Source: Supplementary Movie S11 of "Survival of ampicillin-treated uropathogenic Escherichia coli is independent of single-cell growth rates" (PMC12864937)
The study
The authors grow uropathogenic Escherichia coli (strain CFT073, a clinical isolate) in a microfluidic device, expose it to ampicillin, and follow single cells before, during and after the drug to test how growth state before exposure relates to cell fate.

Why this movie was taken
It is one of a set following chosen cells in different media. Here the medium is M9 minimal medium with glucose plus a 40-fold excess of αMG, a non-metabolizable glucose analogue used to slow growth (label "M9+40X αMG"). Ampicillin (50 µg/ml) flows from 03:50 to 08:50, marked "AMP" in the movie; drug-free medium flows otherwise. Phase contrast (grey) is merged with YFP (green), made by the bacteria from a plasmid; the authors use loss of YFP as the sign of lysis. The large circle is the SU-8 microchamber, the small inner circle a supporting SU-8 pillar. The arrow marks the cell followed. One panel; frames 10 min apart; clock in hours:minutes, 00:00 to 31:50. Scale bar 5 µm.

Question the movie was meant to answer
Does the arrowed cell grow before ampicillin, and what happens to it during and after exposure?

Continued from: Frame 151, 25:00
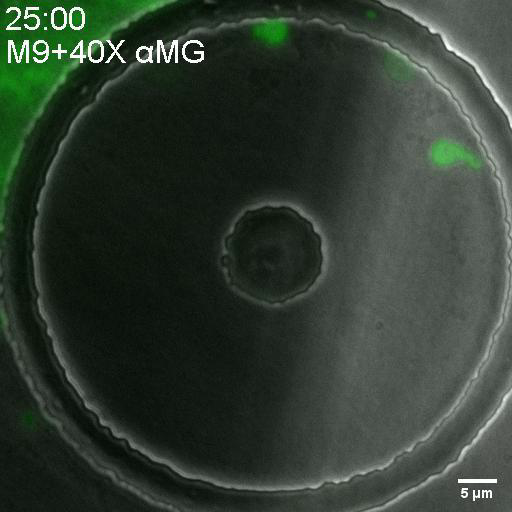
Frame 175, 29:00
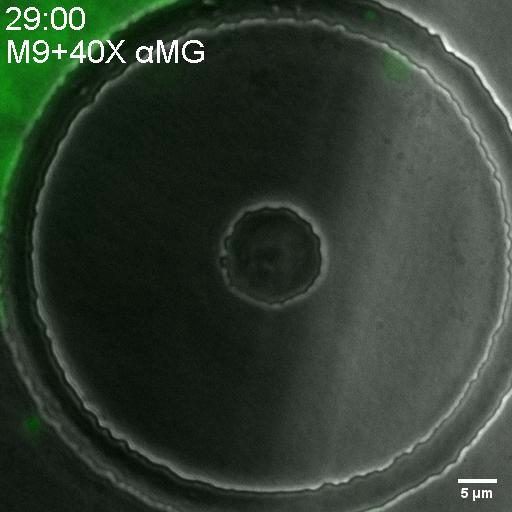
The last two bright survivors in the chamber are lost 17 to 19 hours after ampicillin was removed, so none has recovered here. The side-wall tadpole first swells: by 25:40 its bulb has grown from about 3.5 to 4 µm while the tail shortens and thins, as if cytoplasm drained into the weakened end. It is bright at 25:50 and entirely gone at 26:00. Swelling just before loss favours turgor-driven lysis over detachment, and this cell had roughly doubled its YFP since washout, so resuming synthesis did not save it. The upper cell, which had also been gaining YFP, stays compact and bright until 27:40, then vanishes by 27:50 without visible swelling, so lysis is likely but washout is possible. Making protein and membrane without a dividing, properly walled rod apparently leads here to rupture rather than to a new lineage.

The faint ghost remains, apparently as an emptied envelope with some trapped YFP. Outside, the YFP sheet brightens further, consistent with growth in this αMG medium.

The arrowed cell, lost at the end of the drug, has left no descendant among these survivors, as expected for one that never divided.

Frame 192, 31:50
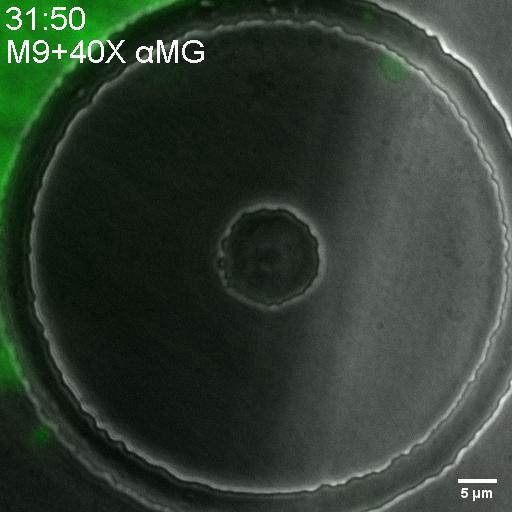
The chamber ends without recovery: 23 hours after ampicillin was removed, no bright cell has reappeared inside, and the swollen ghost near the wall stays faint, with no sign of regrowth or division. Its remaining YFP has barely changed for many hours and is probably protein trapped in a dead envelope.

Outside, the bacterial sheet keeps expanding. Its front advances along the outer wall by roughly 6–8 µm in under three hours, and at 30:20 sharp focus resolves the sheet as packed cells. Growth and division farther back probably push the front forward, so this medium permits growth, though the movie cannot show whether the founders survived the drug or arrived later. A lone cell ahead of the front shifts slightly by 29:30, then stays put; in focus it is a short rod about 2.5 µm long that does not visibly divide.

The arrowed cell's fate is settled by what came before: it did not grow or divide before ampicillin, lost its YFP in the last ten minutes of exposure, and nothing has regrown in its place, so its loss was final, most likely by lysis.

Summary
In glucose medium with excess αMG, most E. coli grew slowly: from 00:00 to 03:50 the isolated cell doubled in length and the arrowed cell's neighbours lengthened and divided by 02:50. The arrowed cell did not. Growing cells were presumably still building peptidoglycan when ampicillin arrived at 03:50. With crosslinking presumably blocked, they kept rod shapes for about an hour and a half. The isolated cell bulged by 05:30 and lost its YFP by 06:10; other survivors were swollen or misshapen. Rupture by turgor through a weakened wall best explains this, though washout could account for some losses.

Drug removal at 08:50 did not end the damage. Some survivors kept making protein, up to doubling their YFP or more, while changing between rods, ovals, crescents and tadpoles, so they grew without restoring a dividing rod. All were lost in turn, the last between 27:40 and 27:50. At 31:50 only a faint ghost remained inside, while YFP-positive bacteria outside had expanded into a dense sheet, showing that this medium permits growth.

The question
The arrowed cell did not grow before ampicillin: it stayed one rod about 2 µm long with steady YFP from 00:10 to 04:20, while the cells on either side lengthened and divided. During exposure it kept its size and YFP, a clean small rod at 07:30 among misshapen survivors, then lost all YFP between 08:40 and 08:50, at the end of the drug. It did not return, so afterwards there was no persistence or regrowth. Loss of YFP within ten minutes makes lysis the best reading; no ghost remained, so washout is not strictly excluded. Its identity is firm until 04:20 and probable after that, because it overlapped a neighbour until about 05:10. So a non-growing cell was killed by ampicillin, later than several growing ones.

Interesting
1. Lack of growth delayed death but did not prevent it. The cell may have kept turning over peptidoglycan without net growth, or resumed slight wall synthesis late. I am confident of the missing growth, moderately of lysis. Fluorescent D-amino acid pulses during the drug, with a membrane-integrity dye, would test whether wall turnover precedes rupture.

2. Two survivors more than doubled or about doubled their YFP over 12 to 17 hours after washout and then vanished. They may have been L-form-like cells: in other work such ampicillin survivors deform, crawl and sometimes return to rods (PMC12074638). The YFP gain is clear; the wall-deficient state is a guess. Labelling peptidoglycan and raising osmolarity after washout would show whether missing wall limits recovery.

3. Bacteria outside formed a sheet while chamber cells failed. Rare persisters, local differences in drug or flow, resistance or later arrivals could explain it. Expansion is clear; its origin is not. Tracking founders from before treatment, mapping flow with a tracer dye and measuring the regrown cells' MIC and response to re-exposure would separate these.

